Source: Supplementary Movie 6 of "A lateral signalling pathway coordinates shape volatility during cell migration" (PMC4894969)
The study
The authors use human MDA-MB-231 breast cancer cells, stimulated to migrate with exosome-containing conditioned medium from fibroblast L cells (ACM), and test what the planar cell polarity protein Prickle1 (Pk1) and its binding partners do in cell shape, adhesion and movement.

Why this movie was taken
It is the Pk1 siRNA condition of a pair; the companion movie shows a cell given control siRNA. Cells were transfected with siRNA against Pk1, two days later with paxillin-eGFP, a marker of focal adhesions (shown in greyscale), and treated with ACM 24 h after that. They were plated on fibronectin-coated glass. Single panel, live TIRF microscopy, which lights only about the lowest 100 nm next to the coverslip. Imaging began 4 h after seeding and treatment; 30 s between frames, 61 frames, about 30 min in all. No clock or scale bar is visible in the frames seen.

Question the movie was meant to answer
In a cell with Pk1 silenced, where are the paxillin-marked adhesions, and how do they and the cell outline behave over time?

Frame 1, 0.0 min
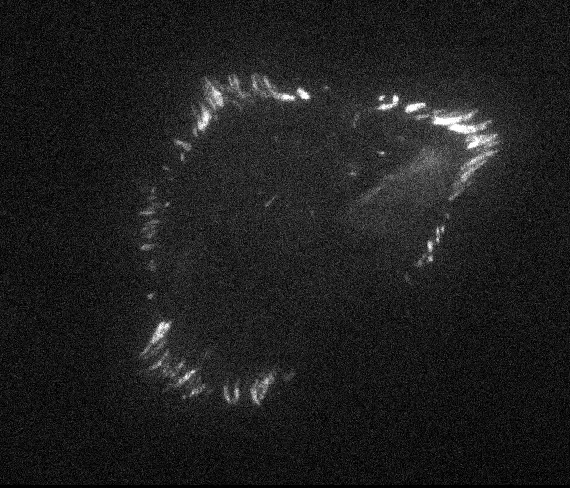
Focal adhesions hold this breast cancer cell to fibronectin: integrins grip the matrix, and scaffold proteins such as paxillin link them to contractile actin. In migrating cells generally, small adhesions form under the advancing edge, then either dissolve or mature under actomyosin tension, while those at the rear must release so the body can follow. ACM is the stimulus to move. With Prickle1 silenced, the experiment asks whether the cell still confines assembly and release to particular parts of its edge, and so changes shape and travels.

At this moment the cell is well spread and anchored around much of its margin, with no obvious front or rear. Paxillin marks many elongated, mostly outward-pointing plaques, a form that suggests mature adhesions under tension. They are densest at three corners, including a pointed one where bright plaques converge on the tip, and probably bear much of the traction there. Between corners they are smaller and fainter, and one long stretch of margin beside the pointed corner has almost none, so its outline cannot be traced; membrane there may be unattached or above the TIRF layer. The central underside holds only a few small adhesions. The diffuse haze behind the point is probably unassembled paxillin in cytoplasm close to the glass. A single frame cannot show turnover.

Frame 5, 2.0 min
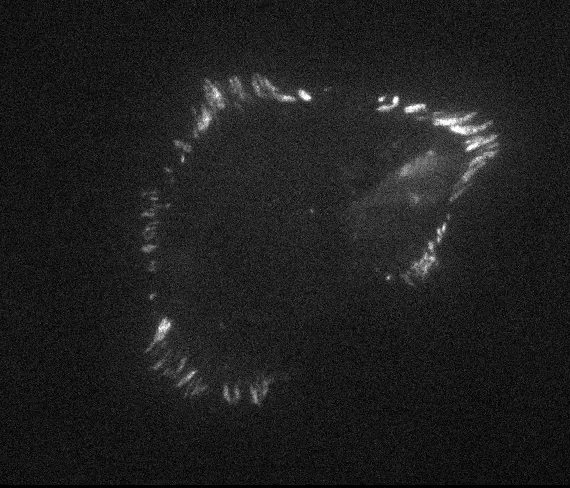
The cell is building new adhesions at one restricted site while most of its older anchorage holds. Where the margin below the pointed corner meets the adhesion-poor stretch, a few paxillin spots grow over successive frames into a cluster of short, closely spaced adhesions, and a separate spot appears beside it by 1 min and brightens. This probably reflects a small local protrusion, with new integrin contacts recruiting paxillin, although strengthening under membrane already there would look similar.

The large plaques at the pointed corner barely move, so the cell does not travel. Several small adhesions beneath the body fade or disappear, showing that disassembly continues despite Pk1 silencing. Some fine adhesions at the corner diagonally opposite the point also look weaker, but less clearly.

Behind the point, the paxillin haze gathers into two brighter patches. The cytoplasm there may have come closer to the glass, or adhesions may be starting to assemble; TIRF intensity alone cannot separate these.

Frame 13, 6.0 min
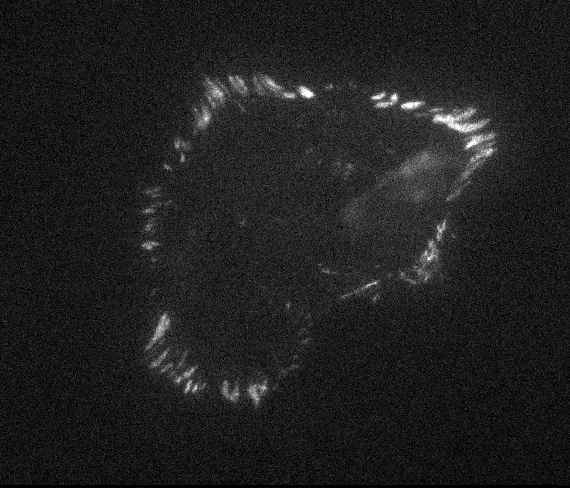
The cell is now anchoring the stretch of margin that was nearly bare of adhesions, working from both ends. From about 3.5 min, faint paxillin appears beyond the new cluster and brightens into a thin streak, with shorter adhesions beside it; at the opposite end, small spots form one after another in an arc leading up from the lower corner. Together they outline an inward-curving edge. New membrane may be spreading here, or a raised edge may be settling onto fibronectin and engaging integrins. The streak lies roughly along the margin, so actin bundles running along the edge probably pull on it.

The large corner plaques persist almost in place, so the cell gains anchorage without obvious rear release or travel. A few weak spots also appear under the body by 5.5 min, so assembly is not confined to the edge.

Behind the point, the two patches in the haze become weaker and more diffuse but do not disappear, and neither draws out into an adhesion. This favours cytoplasm near the glass over adhesions starting to assemble, without excluding brief contacts.

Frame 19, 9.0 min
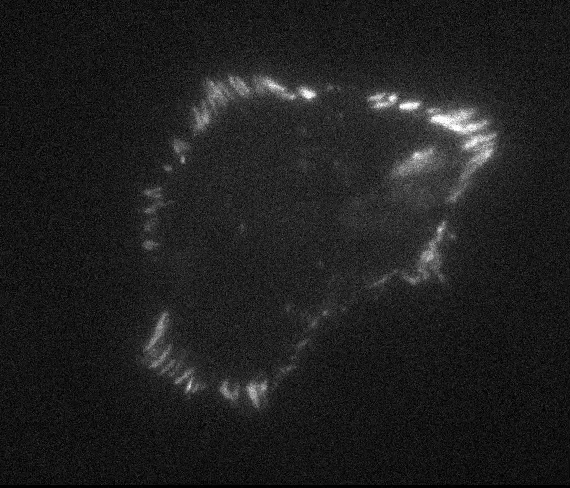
The cell closes the gap in its anchorage, but with transient, shifting contacts rather than large fixed plaques. By 7 min, faint paxillin joins the streak to the small adhesions rising from the lower corner, giving a nearly continuous, straighter margin. The streak then shifts along its own axis toward the cluster and fades at the far end. It is probably sliding under actin tension along the edge, or adding paxillin at one end while losing it at the other. The shorter contact outside it and the one inside the margin both disappear, while the cluster extends a thin outward projection.

Behind the point, a compact paxillin spot appears at 7.5 min and brightens through 8.5 min as the deeper haze fades. This reopens adhesion assembly, which I had judged less likely than cytoplasm near the glass; local membrane approach remains possible. At 9 min the paxillin signal reaches inward from the spot along the edge of the haze, farther than the slight blur in that frame can explain, so whatever recruits paxillin or lowers the membrane there is spreading.

The major corner plaques still hold, with no visible travel.

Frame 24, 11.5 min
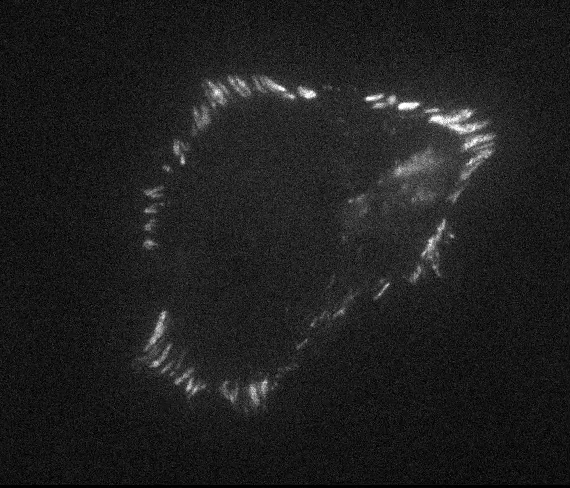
The cell is replacing the continuous paxillin line along its newly anchored margin with separate, short-lived contacts. The streak beside the cluster dims and breaks up by 10 min. From 10.5 min a distinct, steeper adhesion brightens near its former position, slightly farther out, while several slender ones form toward the lower corner. Actin probably pulls these contacts into line as integrins engage, and the edge may be advancing slightly. The cluster loses its inward-running foot and narrows into fine, elongated adhesions, consistent with remodelling under tension.

Behind the point, the inward-reaching signal resolves into a row of paxillin spots at 9.5 min, then dims gradually, its excess over the earlier haze roughly halving by 11.5 min and one weaker focus remaining at its inner end. The haze meanwhile spreads deeper beneath the body. Brief assembly without maturation would fit, as would membrane fluctuating near the glass.

The last weak spots under the centre mostly fade, while the major corner plaques hold. Adhesion turnover therefore continues with Prickle1 silenced, but this cell still does not travel.

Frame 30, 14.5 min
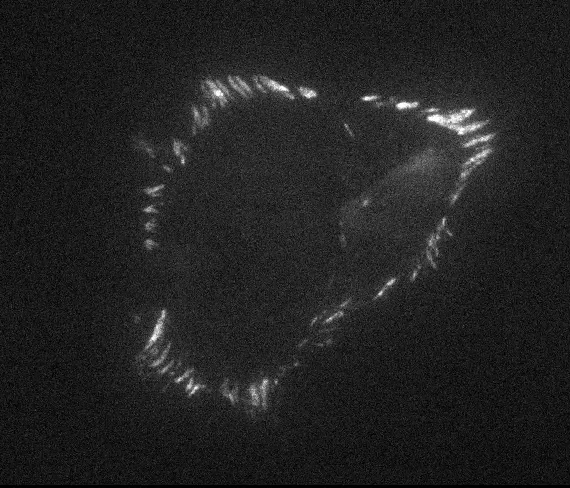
The cell now starts anchoring beyond its margin in more than one place. On the side facing away from the point, faint paxillin appears outside the older adhesions around 13 min and persists. On the formerly bare margin, short contacts form just outside the existing line by 14.5 min. Small protrusions have probably reached fresh fibronectin on nearly opposite sides, so adhesion assembly is not confined to one front. Meanwhile, the distinct adhesion on the formerly bare margin lengthens toward the cluster, while the cluster thins and dims.

Inside the upper margin, a paxillin spot appears at 12.5 min, brightens by 13.5 min, then draws out into a thin streak, as expected if actin tension elongates a nascent adhesion. Behind the point, another spot condenses from the haze, peaks at 13.5–14 min and fades without elongating. Its compactness favours brief assembly over membrane fluctuation, while the smooth haze around it still looks like cytoplasm near the glass.

The major corner plaques hold, so these scattered attempts produce no visible travel.

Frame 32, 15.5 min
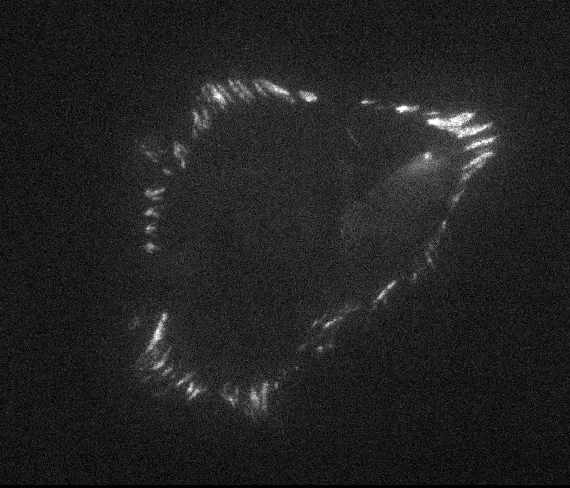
The cell is now dismantling the small cluster it built below the pointed corner. The cluster's paxillin thins between 15.0 and 15.5 min, its outward projection is lost, and only a faint, broken line remains. The contacts there probably never gained enough stable linkage to matrix and actin to mature. The neighbouring distinct adhesion persists, so turnover differs between contacts only a short distance apart. A small adhesion along the upper margin also shrinks.

The streak inside that margin dims as it lengthens and shifts inward, as if actin were drawing it out faster than paxillin is replenished; sliding with weakening grip is likely.

Behind the point, the earlier spot is gone by 15.0 min and a new one condenses nearer the tip at 15.5 min, again suggesting brief, repeated assembly. Faint contacts outside the opposite margin persist without clearly maturing. The major corner plaques hold, and the slight shift shared by all adhesions is probably stage drift, not travel.

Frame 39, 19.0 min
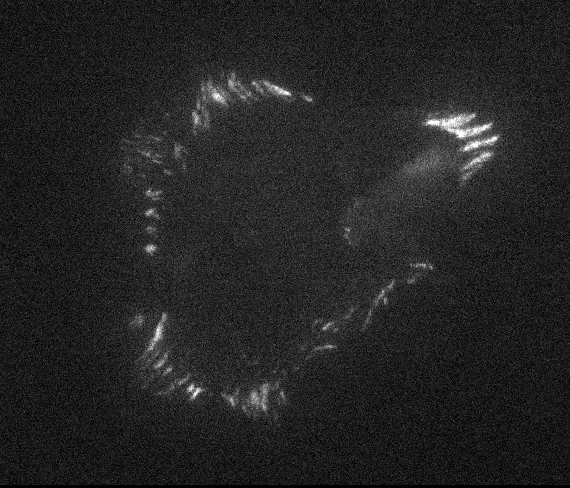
The cell is stripping anchorage from both sides of its pointed corner while the corner's own plaques hold. Below the point, the remaining cluster and the line joining it to the corner lose paxillin by 16.5-17 min, and the lowest plaque then loses its inner tail. Along the upper margin, the small adhesions fade in turn and are gone by 18.5 min. The flanking edges have probably released or lifted, leaving the corner plaques to carry more load, as at a trailing tip that has yet to let go.

On the opposite side, the faint outer contacts, which I had said were not clearly maturing, multiply into a fan of fine, outward-pointing adhesions, probably under a spreading protrusion. This is the first hint of a front-rear axis, but new contacts also form elsewhere: a short adhesion brightens from 17 min at the broken end of the formerly bare margin, and tiny spots persist at the haze's inner end. The cell has not yet travelled.

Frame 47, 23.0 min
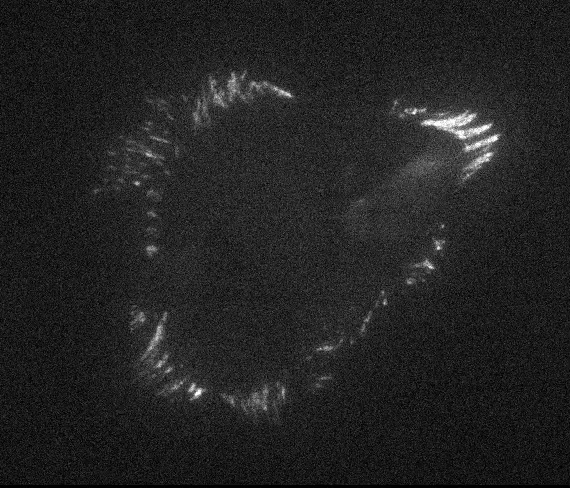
The cell is re-anchoring both sides of its pointed corner, which weakens my reading of that corner as a trailing tip about to let go. Along the upper margin, a paxillin spot appears beside the plaques by 20.5 min and extends into a short row leading away from the tip. Below, spots form beyond the short adhesion from 20.5 min and climb toward the corner, brightening by 22.5 min. The flanking edges have probably spread or settled back onto fibronectin.

On the opposite side, the fan spreads outward and along the margin, while older adhesions at its base dim, consistent with a protrusion leaving earlier contacts to disassemble. The formerly bare margin also gains a short outer contact from 21.5 min as its inner streak breaks up and fades.

At the haze's inner end, one spot peaks near 20.5 min, then it and its tiny neighbours vanish by 22.5 min, again without maturing. Protrusion thus continues at several separate sites, and with the major corner plaques holding, the cell changes outline without travelling.

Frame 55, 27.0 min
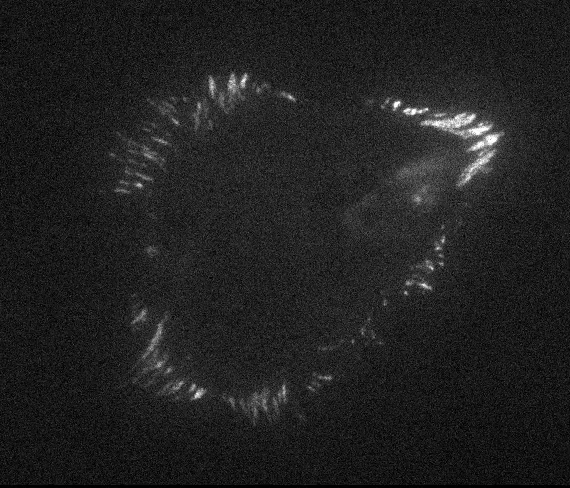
The cell is strengthening anchorage on both flanks of the pointed corner, so it still behaves as a firm hold rather than a rear about to release. Along the upper margin the paxillin row brightens and adds spots farther from the tip. Below, small contacts multiply, and one on their outer side appears around 25 min and elongates by 27 min. The corner's lowest plaque also becomes more continuous, probably from renewed paxillin recruitment under load.

At the corner where the upper margin ends, away from the point, crowded fine adhesions resolve into a few bright, outward-pointing plaques from about 24 min, while inner ones and the streak beside them dim. Older spots at the base of the neighbouring fan mostly disappear. The fan's outermost faint contacts are also lost, so its adhesions reach less far out than at 23 min; that protrusion has paused or drawn back slightly.

The formerly bare margin loses its inner line as short contacts persist or form outside it. Behind the point, a paxillin focus appears by 26.5 min and sharpens by 27 min, probably another brief assembly. Turnover remains distributed around the edge, without travel.

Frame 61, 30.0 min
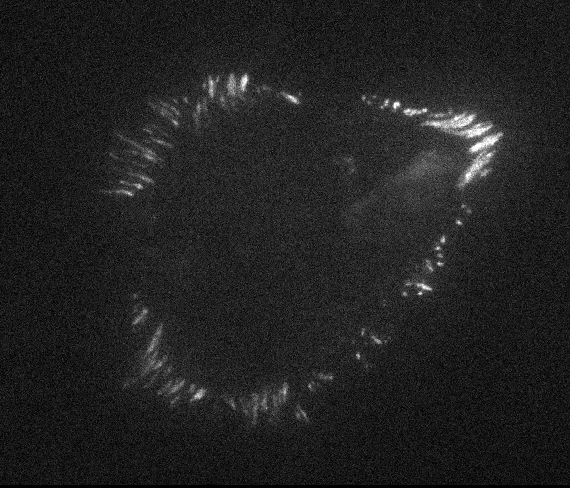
The cell ends the half hour still spreading its grip around the edge rather than committing to one front. Below the pointed corner, paxillin spots appear from about 27.5-28 min in the last gap beneath the lowest plaque, and the upper row adds spots farther from the tip, so new integrin contacts now flank the corner almost continuously. On the opposite side, the fan's adhesions lengthen outward again, most clearly at its lower end from 28.5 min, winning back about half of the reach it had lost since 23 min. Its front therefore advances, falls back and recovers rather than progressing steadily. On the formerly bare margin, the inner line vanishes while outer contacts brighten, as does a short pair near the lower corner.

The focus behind the point fades by 28 min, again without maturing, and another faint patch appears deeper at 29.5 min.

With Prickle1 silenced, this cell still assembles and dismantles small adhesions, but around much of its margin, while its corner plaques persist. Opposed protrusions and unreleased anchors probably explain why it reshapes without travelling; attributing this to Prickle1 needs the control.

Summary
Paxillin-containing focal adhesions couple fibronectin-bound integrins to contractile actin. Migrating cells generally build them under a protruding front and release them at the rear; this cell did not sustain that division of labour. At 0 min, elongated plaques held three corners and one long margin was almost bare. By 9 min, a thin line of paxillin bridged that margin along an inward-curving edge. Separate contacts replaced the line from 10.5 min and, by 30 min, lay about a tenth of the cell's length farther out. From 13 min, the opposite side built contacts beyond its older adhesions; these became a fan that reached farthest at about 23 min, drew back, then partly recovered by 30 min, while the old adhesions at its base disappeared. The lower corner also gained contacts farther out. The pointed corner's flanks lost adhesions by 18.5 min and regained small ones from 20.5 min, yet its main plaques stayed in place. The cell therefore probably spread on several sides against a persistent anchor, changing outline without travelling; the area enclosed by its adhesions grew by roughly a quarter.

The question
With Pk1 silenced, paxillin adhesions lie around most of the periphery, often elongated and outward-pointing, with few under the centre (0 and 30 min). Small ones assemble, elongate and disassemble at several edges, whereas the pointed corner's plaques persist throughout: over half of the adhesion area there at 0 min is still occupied at 30 min, against about a quarter elsewhere. The outline extends on several sides (compare 9, 23 and 30 min), without a lasting single front, rear release or clear displacement. In the companion control cell, only about 6% of the starting adhesion area is still occupied after 30 min, against about a third here; adhesions on the side opposite its narrow tail are replaced by new ones farther out, although its protrusions also switch sites and its tail tip stays attached. Slower replacement and a missing front would fit a need for Pk1 in adhesion turnover and polarity. The movie answers clearly where adhesions are and how they behave in this cell, but only partly for the outline, inferred from paxillin because no membrane marker is present. One cell per condition cannot establish that Pk1 loss is the cause.

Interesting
1. Paxillin foci repeatedly appear and fade behind the pointed corner (for example 7.5-11, 13.5, 20.5 and 27 min). Adhesions there may start but fail to mature, perhaps for lack of tension. In other cells, waves of actin assembly under the body briefly recruit paxillin and then integrin (PMC3206032), which could also produce such foci. Recurrence is fairly certain, the cause is not: membrane may fluctuate near the glass. A membrane marker in dual-colour TIRF, with F-actin and then talin or vinculin, would separate these.

2. On the formerly bare margin, streaks along the edge at 9 min give way to short outer contacts by 30 min. Actin bundles tensioned along a concave edge may yield to protrusion. The change is clear, the mechanism a guess; imaging F-actin while inhibiting myosin II or Arp2/3 would test it.

3. Long-lived corner plaques sit close to contacts lasting minutes. Load may stabilise the plaques, as adhesion lifetime falls when tension is low in other cells (PMC3726642), or their paxillin may exchange while their structure persists. I am confident of the difference, not its cause. Paxillin FRAP with traction-force microscopy, in control and Pk1-silenced cells, would test this.

